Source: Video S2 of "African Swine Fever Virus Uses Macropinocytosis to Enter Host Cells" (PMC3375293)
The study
The authors infect Vero cells (African green monkey kidney) and a pig macrophage line with ASFV, a DNA virus about 200 nm across, and use microscopy, inhibitors and mutant proteins to ask which uptake route the virus takes.

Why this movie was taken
It is the live, infected part of a pair; a separate movie shows mock-infected cells. Vero cells were serum-starved for 24 h, then given ASFV (strain Ba71V, 100 infectious units per cell) for 90 min at 4°C so that virus could bind, washed with cold PBS, and filmed at 37°C. Single panel, greyscale transmitted light (apparently phase contrast), widefield, 20× objective with 1.6× changer. No fluorescent marker is used and the virus is not labelled. The printed clock is min:sec, from 00:00 to 32:16, about 4 s per frame (calculated from the clock and frame count). Scale bar 5 µm.

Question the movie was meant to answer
Does the surface or outline of a cell carrying bound virus change during about the first half hour after warming, and if so, when, where and how?

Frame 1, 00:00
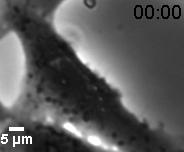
A Vero cell, an epithelial cell from monkey kidney, lies stretched between its neighbours with one long side facing open medium. Beneath its plasma membrane, an actin-myosin cortex holds the surface in shape. Where actin polymerises against the membrane, the surface can ruffle; where membrane detaches from the cortex, cytoplasmic pressure can inflate a bleb. Serum starvation should have quietened growth-factor-driven ruffling, and the cold let ASFV bind while largely blocking uptake. Warming restores membrane traffic and actin dynamics, so the film asks whether bound virus provokes the surface. In other work, a small clathrin-coated pit forms with little change in outline, whereas macropinocytosis involves large ruffles or blebs.

At the start the cell is spread and still attached, with an intact, phase-dense body and many small granules, probably vesicles, lysosomes or mitochondria, toward its thinner side. Its free margin is smooth in the upper part but already carries micrometre-sized knobs in the middle and lower parts, so the surface is not completely quiet. A faint rounded form beside the upper margin could be a thin protrusion or out-of-focus material. Virions, unlabelled and about 200 nm across, cannot be identified, and one frame cannot link the knobs to virus.

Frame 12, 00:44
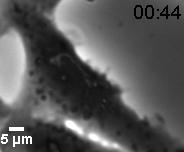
The cell's free edge is already restless in the first 44 seconds, but only locally. The knobs along the middle of the margin persist and change shape, fine projections under about 2 µm stand out beside them by 00:36, and the faint projection near the lower end becomes broader and denser. Changes over seconds to tens of seconds suit local actin polymerisation pushing the membrane, though small blebs or folds moving through focus are possible. The upper margin stays smooth, so the cortex is not being remodelled everywhere.

Inside, granules in the thinner side rearrange by a micrometre or so, showing that the cytoplasm is mobile; motor-driven transport is probable, with some random jostling. The body keeps its spread shape and attachments, since its small shift is shared by the whole field.

Because the knobs were there at the start, this modest activity could be basal motility or recovery from cold as readily as a response to virus.

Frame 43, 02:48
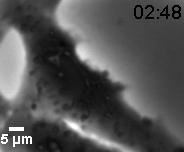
The cell keeps remodelling its free margin at the same few sites, and two of these now project further. From about 01:44 the upper of the two mid-margin knobs stands out as a rounded lobe, while its neighbour draws into a pointed tip about a micrometre further out. This gradual growth, with the lobe lasting a minute or more, fits actin-supported folds better than a simple bleb, which in other cells inflates in about 10-30 seconds and retracts over 1-2 minutes (PMC4632591), though the rounded lobe could still be a bleb.

The upper margin is no longer still: it has advanced by about 0.6-1 µm since the start, flattening the faint form beside it, while the stretch just above the knobs has sunk by a similar amount. The cell is probably beginning to spread there, with thickening or focus as partial causes.

Near the lower end, a thin projection broadens and extends by 01:24, then fades over the next minute, probably a ruffle folding back or leaving focus; the compact knob beside it remains.

Granules keep rearranging. Activity has increased modestly since warming, but neither large-scale blebbing nor closure of a fold into a macropinosome is visible, and recovery from cold remains a possible cause.

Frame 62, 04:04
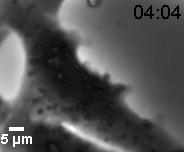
The cell concentrates its local surface remodelling on one site, where the pointed mid-margin projection grows into a larger, curling fold. Up to 03:12 it changes little; by about 03:20 a small curl appears just beyond its tip, by 03:40 the projection reaches about 1-1.5 µm further out with a hooked end, and by 04:04 it is broad at the base and tapers again. Bending and reshaping within tens of seconds favours an actin-supported ruffle over a smooth, pressure-driven bleb. The rounded knob above persists, so neighbouring patches of cortex behave differently.

The upper margin meanwhile keeps advancing smoothly, now 1-2 µm beyond its starting line, which suggests slow spreading or bulging of the cell rather than ruffling. Near the lower end, a faint projection returns from about 03:28, probably a thin sheet extending again.

A ring-like body about 1.5 µm across over the thin cytoplasm at 03:40 is not seen at 03:28 or 03:52, so it could be a drifting particle and is not evidence of a macropinosome. The folding stays local, and its link to virus unproven.

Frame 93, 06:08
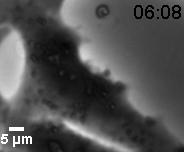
The cell draws its most extended fold back within about 40 seconds: the hooked mid-margin projection at 04:04 is shorter by 04:24 and a blunt lobe by 04:44, and stays so to 06:08. Actin at its tip probably depolymerised or was pulled inward, letting the membrane fold back. No enclosed vesicle is seen forming at this site, so simple retraction explains it as well as fluid uptake does.

The larger change is along the upper margin, which by 06:08 lies about 2-3 µm beyond its starting line as a smooth, dark bulge. The stretch between it and the knobs has sunk about 1 µm, leaving a hollow. Slow spreading or redistribution of cytoplasm probably reshapes the cell here; a smooth front over minutes is unlike a ruffle or a short-lived bleb.

The knob above the retracted fold rounds up and, by 05:48, sits on a narrower base. That makes a bleb more plausible here, although a lifetime of minutes would be long for one.

A phase-light spot about 1 µm wide appears over the body at 05:28, and what is probably the same spot shifts several micrometres across the nuclear region in under a minute, blurring as it goes. A particle above the cell or a vesicle in its upper cytoplasm would do this; it is not seen leaving a fold.

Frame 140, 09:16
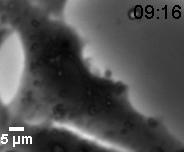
The cell changes most along its border with the neighbour below, while its upper free margin stops advancing. The phase-bright line marking that border holds its length until about 07:44, then extends roughly 3-4 µm toward the thin cytoplasm, patchily by 08:12 and continuously by 09:16. The two cells are probably separating slightly there, or their edges are thickening through actomyosin contraction. A bright boundary also sharpens at the cell's upper end from about 07:12, which could reflect the same mild tensing.

The upper margin gains about another half micrometre by 07:20-07:40 and then holds, roughly 2.5-3 µm beyond its starting line, so spreading there has reached a limit. In the hollow below it, fine projections become slightly more distinct. The upper knob stays rounded on a narrow base; such persistence suggests a stabilised bleb or folded protrusion rather than a short-lived bleb. The retracted fold does not regrow.

Granules in the thin side keep regrouping, and ring-like bodies appear among them by 07:44 and 09:16. They may be vesicles or clustered granules; none can be traced to a closing fold, so they do not show fluid or virus uptake.

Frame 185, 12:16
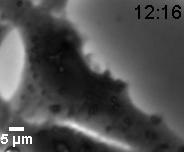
The cell slowly draws the upper mid-margin knob back into its body. At 09:16 the knob is rounded on a narrow base; by 10:48 it is a short peg, and by 12:16 a low, broad-based point. Resorption over two to three minutes could mean that cortical actomyosin is pulling in a stabilised bleb, or that a fold is collapsing as its actin disassembles; the outline cannot separate these. In the hollow just above, a pale rounded form about 2 µm across becomes distinct from about 10:30, perhaps a thin bleb or membrane fold. The knob near the lower end stands out more clearly by 12:16, so the margin is still turning over site by site.

The bright border with the neighbour tapers at its recently extended end, and a thin strand crosses it between about 10:08 and 11:40. Both weaken the idea of progressive separation.

A dense body about 2 µm wide stays near the end of that border throughout, growing more compact by 12:16, while a ring-like one further along comes and goes. Both lie where similar bodies lay at about 09:16-09:30, so organelles moving through focus are likelier than newly formed macropinosomes. More than twelve minutes after the first knobs were seen, no whole-surface response has appeared.

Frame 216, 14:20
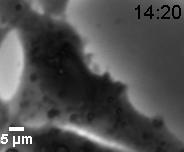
The cell's outline changes little over these two minutes, while its cytoplasm keeps sorting organelles. The mid-margin peg remains as a short stub beside its broader neighbour, so its retraction has stalled rather than finished. The knob near the lower end stays rounded, and the faint projections along the upper margin bend slightly without spreading. Local membrane turnover is therefore neither escalating nor disappearing.

In the thin cytoplasm beside the cell-free gap, small granules draw together between about 12:56 and 13:20, and by 14:20 one compact body about 2 µm across lies there. Microtubule motors probably gather lysosomes or late endosomes this way, though clustering, fusion and overlap in depth look alike here. A row of similar bodies beside the neighbour's border sharpens and blurs repeatedly, so focus explains part of their apparent growth.

None of these bodies can be traced to a margin fold. They could be endocytic compartments, but equally ordinary organelles recovering from the cold, and they are not evidence of virus uptake.

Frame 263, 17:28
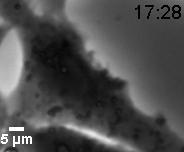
The cell keeps its free margin active without widening the response. From about 15:52 the broad mid-margin lobe sharpens from a rounded shape into a shelf-like edge pointing outward, while the peg beside it sinks until by 17:28 it is little more than a bump. Renewed actin polymerisation probably supports the first, and continued resorption explains the second. The knob near the lower end becomes rounder and stands further out on a narrower base. Having lasted for many minutes, it is more likely a stabilised bleb or actin-filled protrusion than a freshly inflating bleb.

Inside, the compact body beside the cell-free gap is no longer distinct by 14:52, so it was probably a transient cluster or overlap rather than a fused compartment. The larger cluster near the neighbour's border persists but elongates, and the bodies beside it separate and regroup within tens of seconds, fitting motor-driven organelle traffic. None is seen arriving from a margin fold. The spread body and restricted sites of activity still show no large, cell-wide response.

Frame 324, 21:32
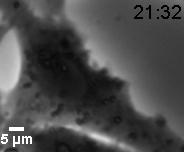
The cell now remodels the hollow in the upper part of its free margin. The faint, loosely attached projection at 17:28 gives way by about 19:28 to a dense point continuous with the body, and it persists to 21:32, with the pale rounded form still beside it. A thin fold has probably thickened with actin support or folded back onto the margin, although focus could contribute. The middle lobe stays shelf-like until about 20:52 and then blunts slightly, while the stub and lower knob remain. Activity is therefore somewhat more widespread, but still not cell-wide.

Inside, the cluster near the neighbour's border bends by 19:28, then narrows into a string of smaller bodies, so it was probably associated organelles rather than one fused compartment. Nearer the lower margin, a dense body distinct from 20:12 appears ring-like by 21:32. A change of focus could explain that, and no margin fold can be followed into it.

The lower end of the cell-free gap becomes hazy, and a pale, thin area opens beneath it. Thinning of the cytoplasm or a small new opening would look alike, so neither closure nor spreading can be read there.

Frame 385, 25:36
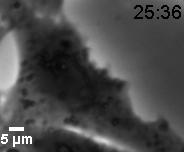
The cell carries a group of organelles outward through its thin cytoplasm, probably by intermittent motor-driven transport. The string near the neighbour's border at 21:32 bunches up by 22:12, stretches again at 23:36 and reaches the region beside the cell-free gap by 24:56, about 10 µm away. Steps of uneven size are unlike steady drift, and the low average speed, near 0.05 µm/s, suggests pauses or opposing motors. The group's changing shape supports loosely associated organelles over one fused compartment. Its movement away from the free margin gives no sign of arriving cargo.

At the margin, the stretch beside the lower knob draws back by 1-1.5 µm, deepening the bay there, probably through local contraction; the knob shifts inward with it. The small rounded form beside the upper point fades after about 22:52, while the point persists, and the middle lobe sharpens again.

A phase-light spot wanders over and around the nuclear region from about 22:16 to 25:20, jumping a micrometre or more between frames and blurring into rings. Such erratic motion is more like a loose particle on or above the cell than an organelle on a track, and it is not seen forming from a fold. Surface activity remains local.

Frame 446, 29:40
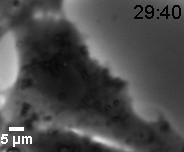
The cell sends another group of organelles along the same route through its thin cytoplasm, in two fast steps separated by a pause. A ring-like group lying near the end of the neighbour's border at 25:36 shifts about 6 µm toward the cell-free gap by 26:16, lingers there until 28:20, then moves a similar distance by 29:00 and lies against the earlier group by 29:40. Steps averaging about 0.15 µm/s, with the group breaking up and regrouping, support intermittent motor transport, probably along shared microtubules, although identity across the gaps between frames is not certain. Small bodies higher beside the gap also gather into one cluster by 27:36, without proof of fusion.

At the free margin, the upper point blunts, probably as its fold draws in, while the middle lobe persists. The lower knob carries a fine spike, clear by about 26:30, probably a thin actin-supported projection. A faint arc beside it at 29:40 is likely out-of-focus material in the medium. Protrusion remains local, and no fold is seen feeding these organelles.

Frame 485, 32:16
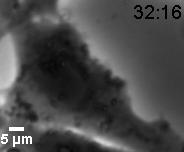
The cell gathers organelles beside the cell-free gap, and their repeated separation argues against stable fusion. The group there stretches into a bar about 6 µm long at 30:32, splits into discrete bodies by 30:56 and regroups by 31:24. The cluster higher beside the gap moves down over the same period, and by 31:52 the bodies form a branching chain, still present at 32:16. Opposing microtubule motors probably pull on loosely linked organelles.

The cell's upper end draws in by 1-2 µm, probably through cortical contraction. Small rounded forms beside it from about 31:56 to 32:16 change place between frames, so they are probably drifting debris rather than blebs. At the free margin, the middle lobe and lower knob persist, and the knob's spike becomes less distinct.

After about half an hour at 37°C, the cell has shown slow reshaping of its free edge and persistent local folds and knobs, but no cell-wide blebbing or visible macropinosome closure. Attributing them to virus needs the mock-infected comparison.

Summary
The Vero cell holds its membrane over an actomyosin cortex. Local actin assembly can push out folds, cortical detachment can release blebs, and retraction removes either. Small knobs were already present at 00:00. Over the first 7-8 minutes the smooth upper margin advanced about 2.5-3 µm and then held, leaving a hollow between it and the knobs. One mid-margin fold grew and hooked by 04:04, then retracted by 04:44; the rounded knob above it sank slowly from 09:16 to 17:28. The fold's site formed a shelf-like lobe again from about 15:52, and the lower knob enlarged and persisted. By 21:32 the hollow carried a dense point, and by 25:36 the margin beside the lower knob had drawn back. At 32:16 the whole free edge looked more uneven than at the start, although the cell stayed spread.

Inside, loosely associated organelles separated, regrouped and moved through the thin cytoplasm, mainly after 22:00, probably on microtubules. They had gathered beside the cell-free gap by 29:40 to 32:16. No margin fold was seen to close into a vesicle, and none could be followed to these organelles.

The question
The movie answers this partly. The surface does change, in two ways: a broad, slow advance of the upper margin during the first 7-8 minutes, and folds and knobs at a few sites, strengthening by 02:48 to 04:04 and reaching the hollow later (19:28 to 21:32). The hooked fold best fits an actin-supported ruffle; rounded knobs could be blebs, but most last longer than typical blebs. Cell-wide blebbing and macropinosome closure are not seen. The single cell in the mock-infected movie keeps an almost smooth free margin for about 30 minutes: along the same length, its edge deviates by about 0.1 µm from a smooth curve, against about 0.2 µm here at the start and 0.3-0.5 µm in active periods. That favours a link with infection, but it is one cell against one, this cell already had knobs at 00:00, and the virus is unlabelled. Published work disagrees on whether ASFV itself provokes ruffling in Vero cells, and material in virus preparations has been proposed as another trigger (PMC5748609). Widefield imaging could miss dorsal ruffles and small pits.

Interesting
1. The mid-margin and lower protrusions recur or persist at nearly fixed sites for most of the film. Lasting cortical weak points, actin-nucleating patches or adhesions could explain this. I am fairly sure of the persistence, but not of its cause. Imaging labelled F-actin, membrane and virus together, with Arp2/3 or myosin inhibition, would separate ruffles from blebs and test for virus at these sites.

2. Organelles travel in loose groups and accumulate beside the cell-free gap (24:56 to 32:16). This could be outward redistribution of lysosomes or late endosomes, perhaps as serum-starved cells recover from cold. I am confident of the accumulation, less so of individual tracks. LAMP1 and fluid-dextran labelling, nocodazole and mock infection would test identity, origin and transport.

3. The cell reshapes as a whole as well as locally. Besides the early advance of the upper margin, the visible cell-free gap loses about 4 µm at its upper end and 2 µm of its width by 32:16, while a pale area opens below it, so it is not simply closing. Slow spreading after cold, or movement of the neighbours, could explain this. I am confident of the shifts but not of their cause; labelled membrane and actin in wider fields, in mock and infected cells, would decide.

